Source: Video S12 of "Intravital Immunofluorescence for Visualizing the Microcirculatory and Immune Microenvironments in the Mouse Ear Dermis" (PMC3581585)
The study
The authors surgically expose the dorsal ear dermis of living, anaesthetised mice, stain it in place with antibodies, and film cells, vessels and extracellular matrix with a wide-field fluorescence stereomicroscope (no optical sectioning in depth).

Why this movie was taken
It is part of the imaging of leukocytes around lymphatic vessels. The mouse appears to be a chimera (from the matching figure): a wild-type mouse given EGFP bone marrow two months earlier, so its leukocytes are green. Red is collagen IV (basement membrane, which outlines blood and lymphatic vessels and other dermal structures); cyan is extracellular deposits of the chemokine CCL21. The field includes a pre-collecting lymphatic vessel with a CCL21 deposit. The tissue was stimulated with anaphylatoxins (serum activated with cobra venom factor). Single panel, 48 frames, about 1 min apart; the printed clock runs from 1:10:08 to 1:57:08 PM. The scale bar is labelled "50 mm", almost certainly meaning 50 µm.

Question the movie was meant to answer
How do leukocytes move, change shape and distribute over time in stimulated dermis, relative to the lymphatic vessel and the CCL21 deposit?

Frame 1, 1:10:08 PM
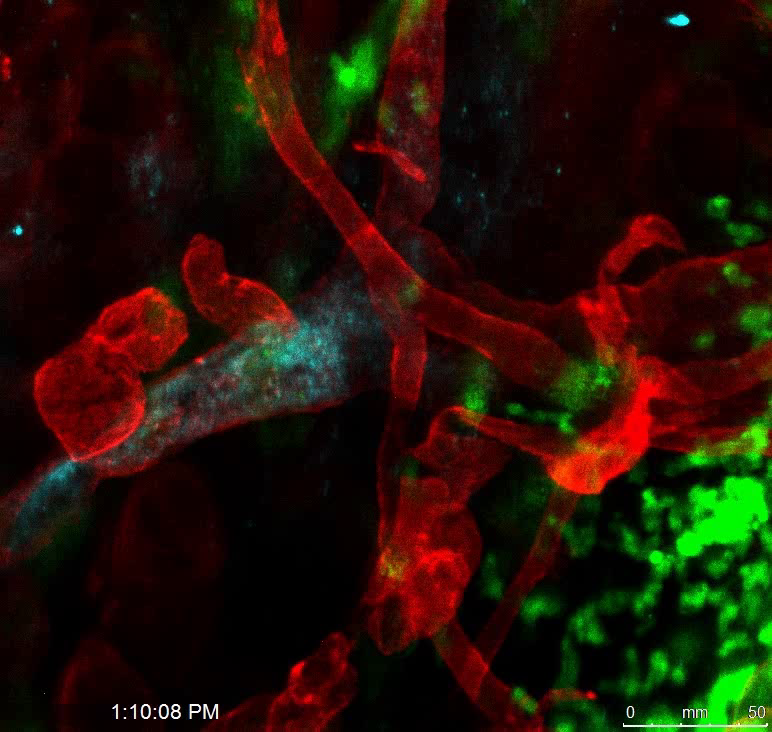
The system is living ear dermis, in which bone-marrow-derived leukocytes travel among blood vessels, interstitial matrix and lymphatics. Collagen IV outlines the basement membranes of narrow, branching tubes, probably blood vessels, and of a broader pre-collecting lymphatic that runs on beneath them. It also outlines rounded bodies about 40 µm across, possibly adipocytes. Lymphatic endothelium secretes CCL21, which in mouse dermis forms a gradient decaying into the interstitium and guides dendritic cells into lymphatics [PMC7946817]. Here it lies as a granular deposit concentrated along one stretch of the pre-collector. Fainter granules mark the broad tube that meets it under the blood vessels, probably another arm of the same lymphatic, and the nearby interstitium.

Anaphylatoxins, chiefly C5a and C3a, add a competing cue: in other tissues they activate endothelium and attract neutrophils and monocytes. The movie tests whether the recruited leukocytes move toward the lymphatic and its CCL21, or gather elsewhere.

At this point the response is already under way and strikingly lopsided. EGFP leukocytes crowd the interstitium on the side away from the CCL21 deposit. Many are separate, irregular cells about 10 µm across, bordering a dense mass where individuals cannot be resolved. A second, small EGFP group lies between the oblique blood vessel and the broad tube. Only sparse, dim EGFP signal lies near the deposit, so CCL21 is not the main gathering point now. EGFP does not reveal leukocyte type, though neutrophils are probably prominent. Without depth sectioning, cells overlapping a vessel may lie above, below or inside it. One frame cannot show who is migrating.

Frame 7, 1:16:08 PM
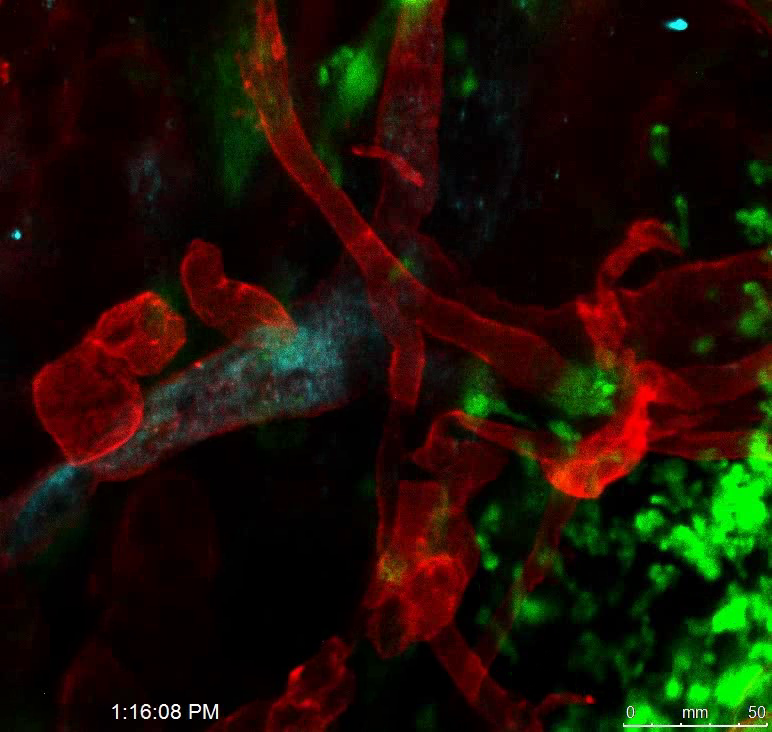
The recruited leukocytes are actively migrating, while the collagen IV scaffold stays almost still, so their displacement is not tissue drift. At the upper edge of the crowded region, one EGFP cell elongates, leaves its neighbours and advances about 25 µm in four minutes, with another elongated cell behind it. Its speed of about 6 µm/min fits amoeboid crawling, in which actin extends the front and myosin pulls up the rear.

Other cells round up, stretch and change places beside the narrow vessel. Near the upper end of the broad tube, EGFP cells overlapping it are followed by cells just outside; they may have crossed its wall or merely passed above or below it.

The dense mass persists while its edge is remodelled minute by minute, probably through local exchange of cells. The CCL21 deposit keeps its place and attracts no visible influx. Motility is therefore high, but without a shared course toward the deposit; local anaphylatoxin or leukocyte-derived signals may be holding most cells in the cluster.

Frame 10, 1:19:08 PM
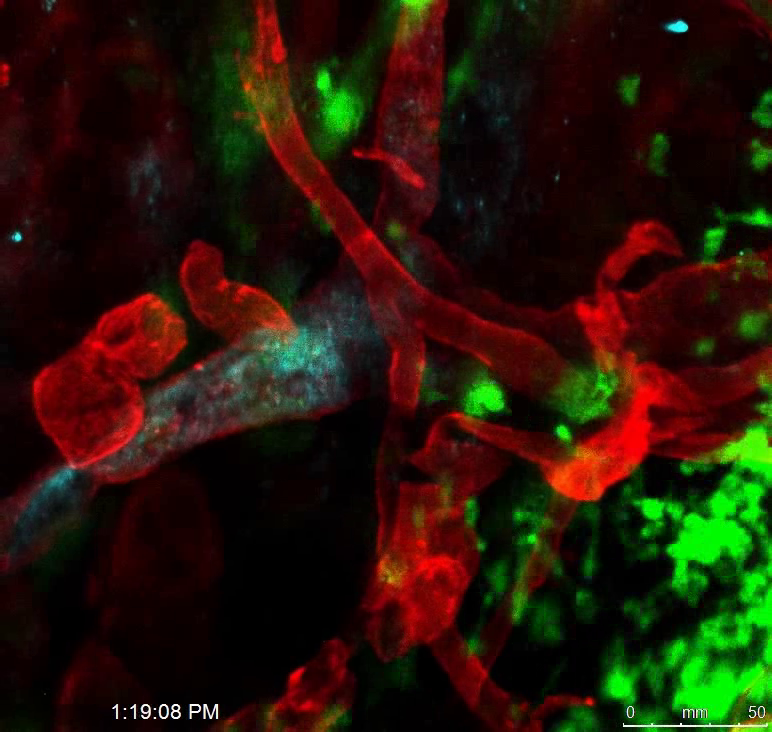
Leukocytes are now leaving the crowded region in a loose file, so the earlier departure was not a lone event. The leading EGFP cell advances another 20 µm or so in three minutes. The second covers about 24 µm and ends almost where the leader began, while further elongated cells appear behind them. A shared path at 7–8 µm/min suggests a common matrix track, a diffusible gradient or a trail cue, which the movie cannot separate. Their course brings them little nearer the CCL21 deposit, which stays unchanged, so it gives no sign of guiding them.

In the cluster, separate clumps merge into a more compact mass while gaps open nearby, probably through cell-cell adhesion and local attractants. Beside the narrow branch, EGFP cells become streaks aligned with its wall, consistent with crawling along or inside it. Between that branch and the pre-collector, a cell with a long tail gives way to two bodies, then one compact body: retraction, contact or overlap could explain this.

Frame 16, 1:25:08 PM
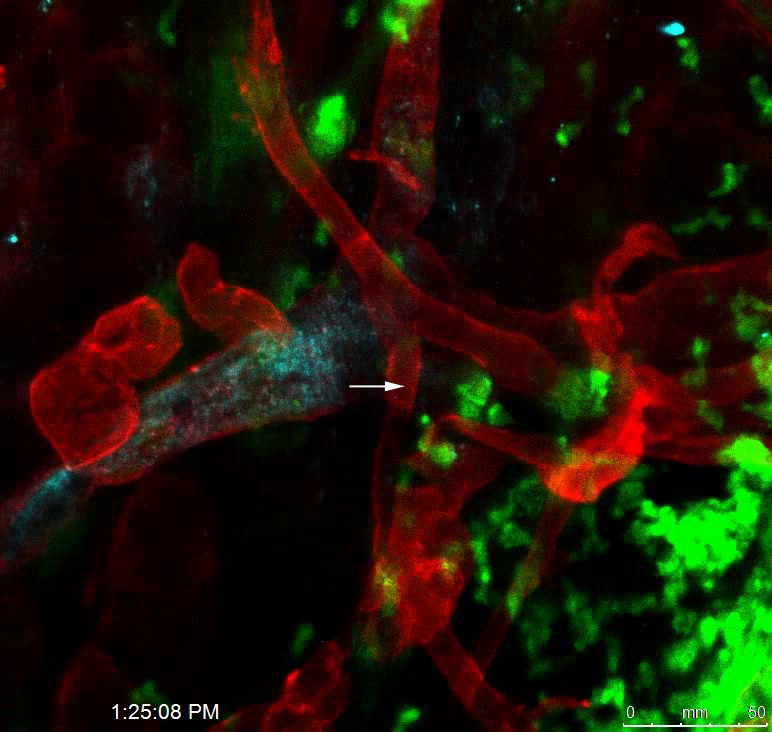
Leukocytes are spreading into tissue that was nearly empty, with the file that left the crowded region giving way to a loose scatter of crawling cells. More EGFP cells now occupy the interstitium above the cluster, many bent or elongated. Between the pre-collector and the branching vessels, a compact clump loosens into several bodies, some near the collagen IV-lined tip, so such clumps are temporary contacts. The dense mass breaks up at its edge and closes again within minutes, consistent with continual cell exchange.

One dim cell appears near the pre-collector and moves roughly 15 µm in two minutes to the margin of the CCL21-rich stretch. This qualifies the earlier lack of visible influx, but a single approach cannot establish CCL21 guidance. A faint EGFP patch also shifts along the narrow oblique vessel at about 4 µm/min, much slower than free blood-borne transport; it is probably a leukocyte crawling along the wall, inside or out. A second dim patch appears at 1:24 over the branch that the authors' arrow marks, just above the arrow tip, and by 1:25 lies partly on its wall facing the CCL21 deposit. It is probably a leukocyte passing over, under or through that branch.

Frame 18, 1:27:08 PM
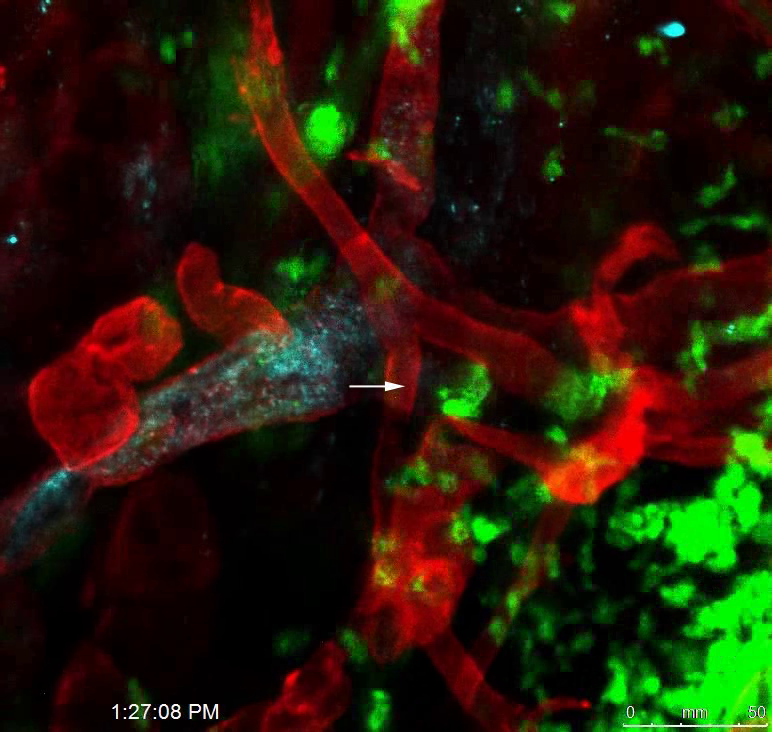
The leukocytes in the open interstitium are moving independently rather than as a stream. Of the cells scattered above the cluster, one advances about 15 µm in two minutes, away from the tissue edge. Another covers about 10 µm on a different heading, and a third stretches thin while hardly advancing. Such divergence suggests that each cell polarises on its own local cues, with no single steep gradient steering them.

At the pre-collector, the dim cell near the CCL21 deposit shifts back from the margin, then partly returns, without entering, which weakens the case that its approach was CCL21-guided. On the opposite side, however, the dim EGFP over the arrowed branch slides down its deposit-facing wall, and by 1:27 a faint patch lies just beyond it, probably the same leukocyte emerging toward the lymphatic. The bright body beside the oblique vessel points at the wall, then rounds up in place; it is probably a few packed cells, because separate bodies joined it earlier, and it is adherent rather than migrating.

The clump at the collagen IV-lined tip, which had loosened, draws together again, and the main cluster becomes more compact. Its upper island separates more clearly from the larger mass, probably through adhesion among neighbours and local attractants.

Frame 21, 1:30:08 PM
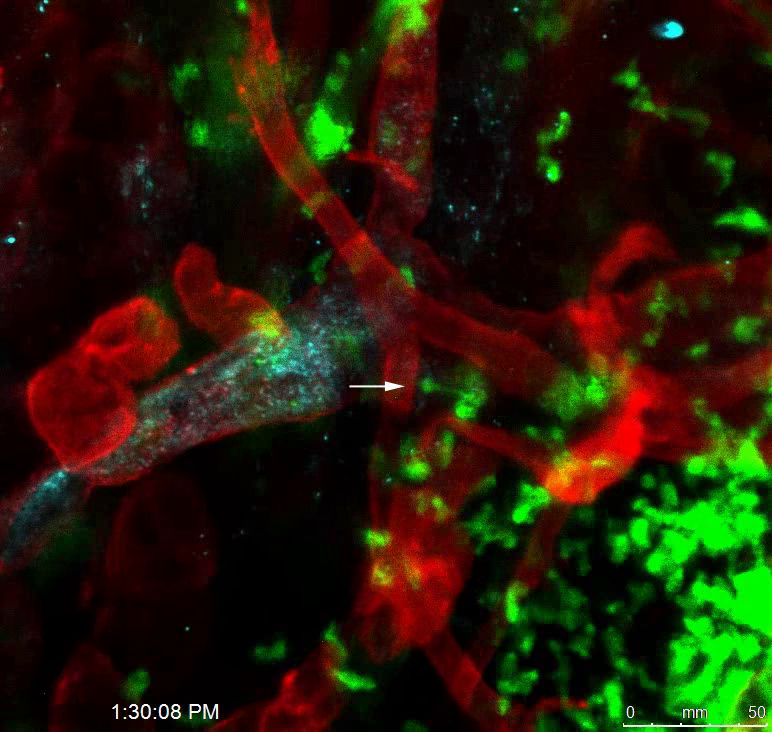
Leukocytes now reach the CCL21-rich end of the pre-collector from two sides. From one side, the dim EGFP cell at the margin crawls about 20 µm in three minutes and ends as a brighter body over the base of the short collagen IV-lined side tube, at the deposit's border rather than on its densest part; an elongated companion stays just outside. From the other, the EGFP patch that had crossed the arrowed branch emerges as a dim, broad body and shifts onto the margin of the CCL21-rich stretch by 1:30. My earlier doubt therefore needs softening: these are real contacts or overlaps in projection. Entry and guidance by CCL21 remain unproven, because only single cells approach.

The main cluster again shows how temporary its adhesions are. Its upper island stays compact for about two minutes, then breaks into separate bodies within the last one, while the larger mass persists. Beside the bright vascular node, an EGFP body enlarges and shifts outward, consistent with crawling along or from beneath the wall. The clump at the collagen IV-lined tip sends out a thin process toward the arrowed branch whose end swells into a small round body, probably a cell crawling out while still tethered to its neighbours.

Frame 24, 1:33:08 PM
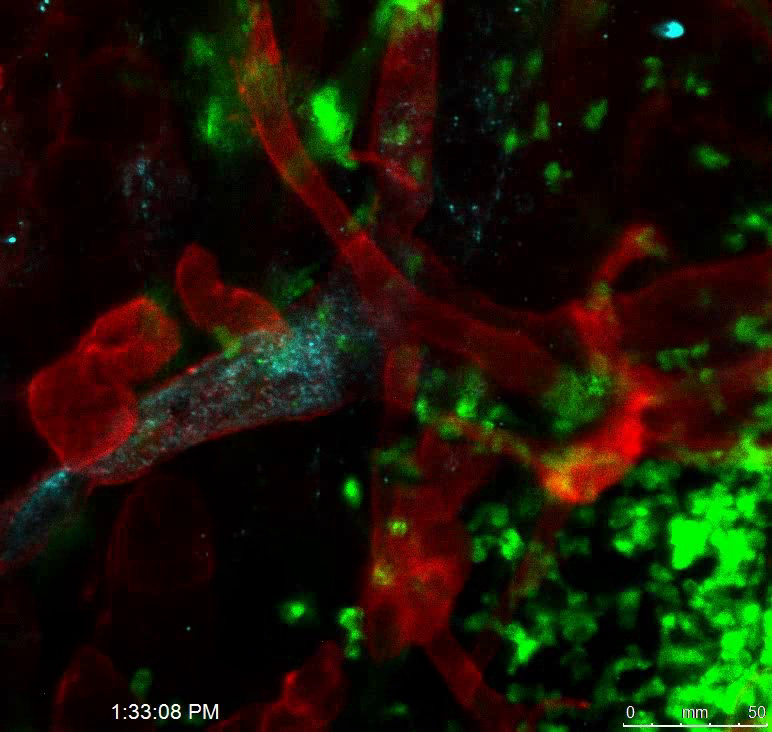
The leukocyte cluster is loosening. Its dense mass splits into smaller clumps and separate cells, although a compact knot re-forms within it, so adhesion is still being made and broken locally. Cells also line a rounded gap beneath the vascular node, perhaps skirting an unlabelled obstacle.

At the pre-collector, the EGFP cell over the side-tube base moves on about 14 µm along the side tube's lower edge to the vessel wall, away from the densest CCL21. At the junction end, though, dim EGFP bodies shift farther over the CCL21-rich stretch and its upper margin by 1:33. Single cells therefore both leave and move onto the deposit in the same minutes, which argues neither for retention nor for entry.

Below the pre-collector, three cells now share a broad heading toward it. One leaves a collagen IV-lined wall and advances about 19 µm in three minutes; two others travel roughly 15 µm. CCL21 could contribute, but so could matrix tracks or chance.

EGFP signal also spreads along the narrow branch and looped tube beside the node, probably from leukocytes crawling on or within these vessels.

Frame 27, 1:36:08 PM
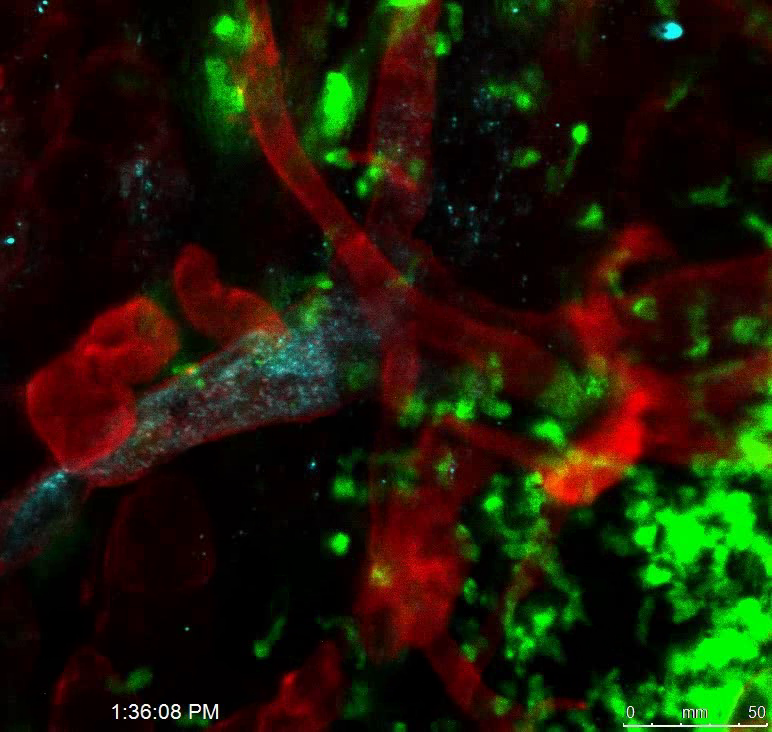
The leukocyte mass is drawing back together, reversing its recent loosening. Within about two minutes the scattered clumps join into compact aggregates, while other EGFP cells form a thin network along the slender collagen IV branch below the vascular node. A nearly cell-free space opens between them, so the cells are probably being sorted between adhesion to neighbours and crawling on the vessel or matrix.

At the pre-collector, what is probably the same EGFP cell continues along the outer edge, about 18 µm in three minutes, away from the densest CCL21. It seems to use the wall as a track, not an entrance. Other EGFP bodies overlap the deposit's upper margin throughout 1:34 and 1:35, then draw toward its outer side by 1:36, so contact with the CCL21-rich stretch lasts minutes but still does not lead inward. Below the vessel, the shared heading toward it breaks down: one cell turns and moves about 14 µm away.

The EGFP signal on the narrow branch largely fades as a bright body appears where the branch meets the node, perhaps a cell shifting position or depth. Above the cluster, a stretched cell gathers into a round body trailing a thin tail, consistent with slow rear retraction.

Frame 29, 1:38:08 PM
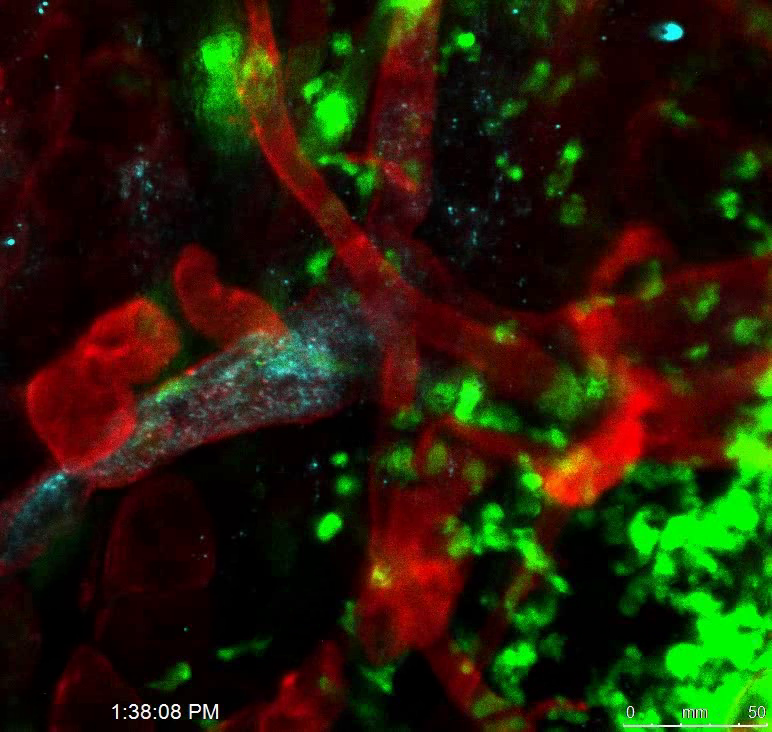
Leukocyte clustering now spreads beyond the main mass. The thin EGFP network along the slender collagen IV branch gathers within two minutes into brighter chains and knots, while the cell-free space beside it persists. The main mass's upper island compacts and then sends cells toward the lower mass, partly closing the gap between them. Local cell-cell attraction, probably involving adhesion and secreted attractants such as LTB4 if these are neutrophils, would explain both.

Near the node, an EGFP cell crawls about 17 µm along the narrow branch and reaches the clump at the collagen IV-lined tip, so that clump grows by recruitment.

Below the pre-collector, one cell rounds up and re-elongates on a new axis as another approaches it, so polarity is rebuilt within minutes. The EGFP that overlapped the deposit's upper margin moves off within a minute to a compact body outside the vessel, so that contact ended without entry. The cell on the pre-collector stretches along its wall, again without clear entry.

Above the cluster, the tailed cell's body moves back along its thin process, so my rear-retraction reading now looks doubtful.

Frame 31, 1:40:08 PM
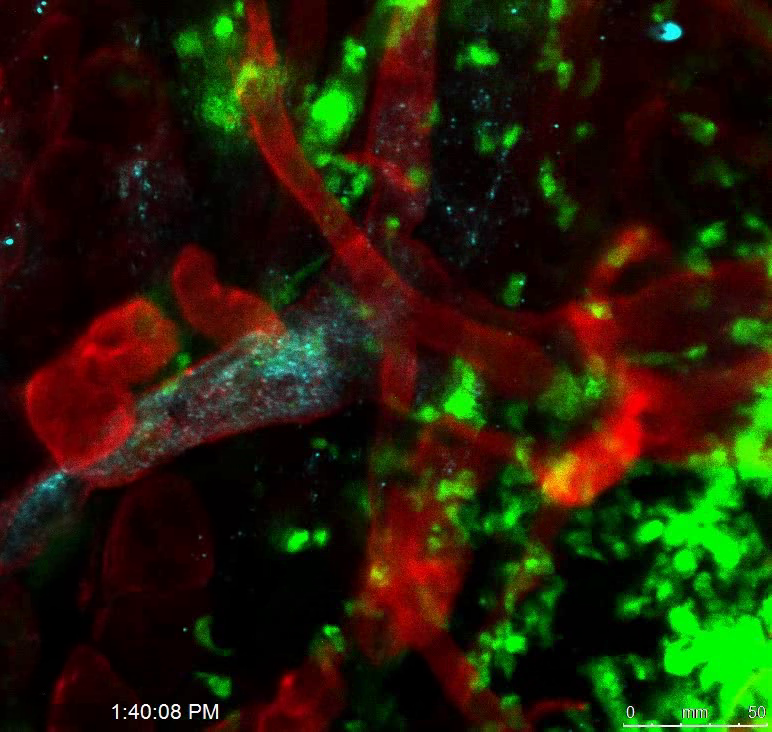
The wider leukocyte clustering proves short-lived. Within two minutes the EGFP knots along the slender collagen IV branch thin into small, loosely connected bodies, and the upper island frays into chains and separate cells. Dim cells spread into the upper part of the cell-free space, while the lower mass becomes more compact. Attraction therefore seems local and brief, with different aggregates gaining and losing cells independently. The large EGFP patch beside the oblique vessel also breaks up, whereas the clump at the collagen IV-lined tip draws into one compact body.

On the looped tube near the node, what is probably one cell follows the curve for about 20 µm and lengthens along it, consistent with crawling on or inside the vessel.

At the pre-collector, the wall-associated cell turns outward and gives way to a body just outside, so it has followed the wall without going in. A dim EGFP body persists over the deposit, shifting toward its upper margin, and another cell stretches thin toward that edge. Cells below the vessel head in different directions, some toward it and some away, so there is still no uniform response to CCL21.

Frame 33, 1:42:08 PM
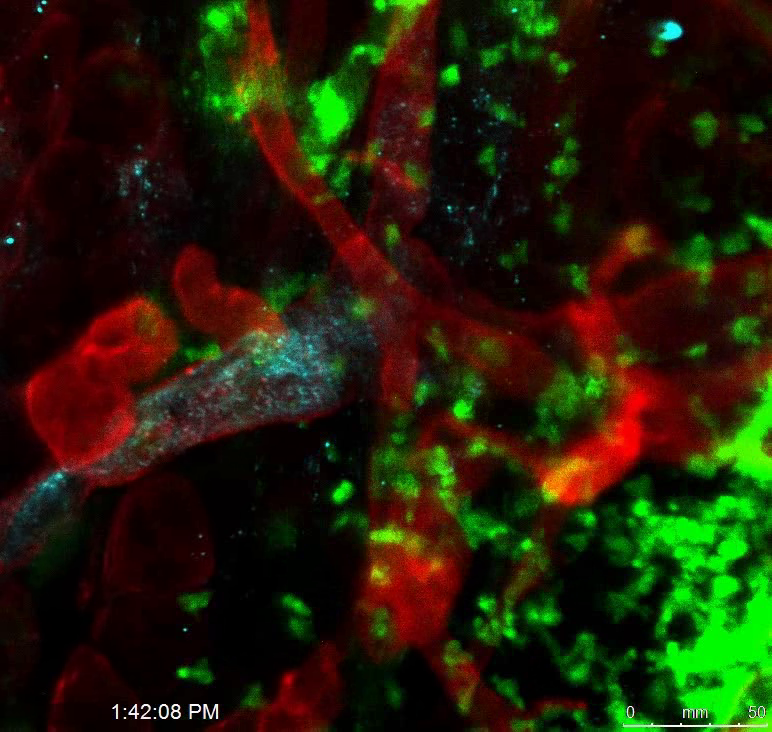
The leukocytes are redistributing again, with aggregates gaining and losing cells independently. Over the broad collagen IV-lined structure below the vessel junction, EGFP cover rises from roughly a quarter to a half in two minutes, partly as a short transverse band, consistent with many cells crawling over or within it. In the main cluster, the upper island breaks into many small bodies that fill much of the gap toward the lower mass, while EGFP at the far edge becomes denser. The compact clump at the collagen IV-lined tip breaks up within the first minute, leaving one round cell and dimmer neighbours, so that contact lasted only a few minutes.

Below the pre-collector, a cell crawls about 20 µm toward its level, and three others shift roughly 8–14 µm with a similar upward component. A shared heading has therefore returned, but the last one soon failed, and none of these cells reaches the CCL21 deposit. The cell that had followed the pre-collector's wall has turned back toward the side tube, outside the vessel. The thin cell at the deposit's edge shortens into a broader body without entering, probably by retraction.

At the looped tube's base, EGFP fades as a body appears just outside: possibly an exit, possibly passage above or below.

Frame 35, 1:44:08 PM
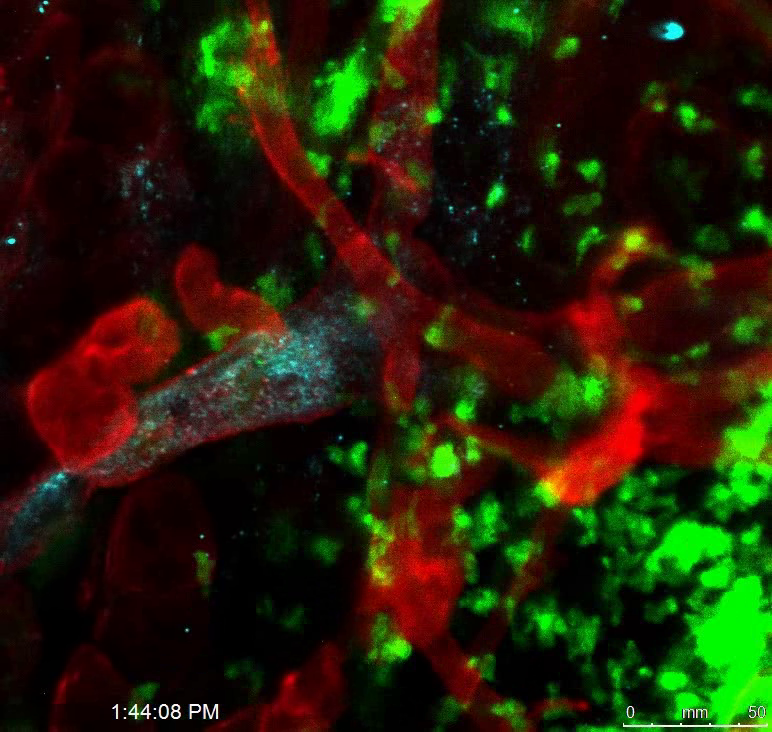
The main leukocyte cluster is re-forming by local gathering. The small bodies that replaced its upper island first arrange as a ring around a dark centre, then close within the next minute into a compact clump about 30 µm long. The lower mass consolidates too, while a gap remains between them. This inward movement to two separate centres fits short-range attractants plus adhesion, as in neutrophil swarming elsewhere; cell type here is unproven.

Over the broad structure below the vessel junction, scattered EGFP arcs give way to a bright rounded body nearby, perhaps cells gathering or changing depth. At the node's lower tip, diffuse EGFP shifts to the wall's edge, consistent with a cell moving along the wall or emerging from beneath it.

Below the pre-collector, one cell follows the edge of a rounded body, possibly an adipocyte, and comes about 14 µm nearer the vessel, so that surface may serve as its track. A second moves roughly 12 µm the same way, but another moves about 19 µm away, so the heading is not shared by all. A cell beside the side tube shifts along the pre-collector's margin without clear entry.

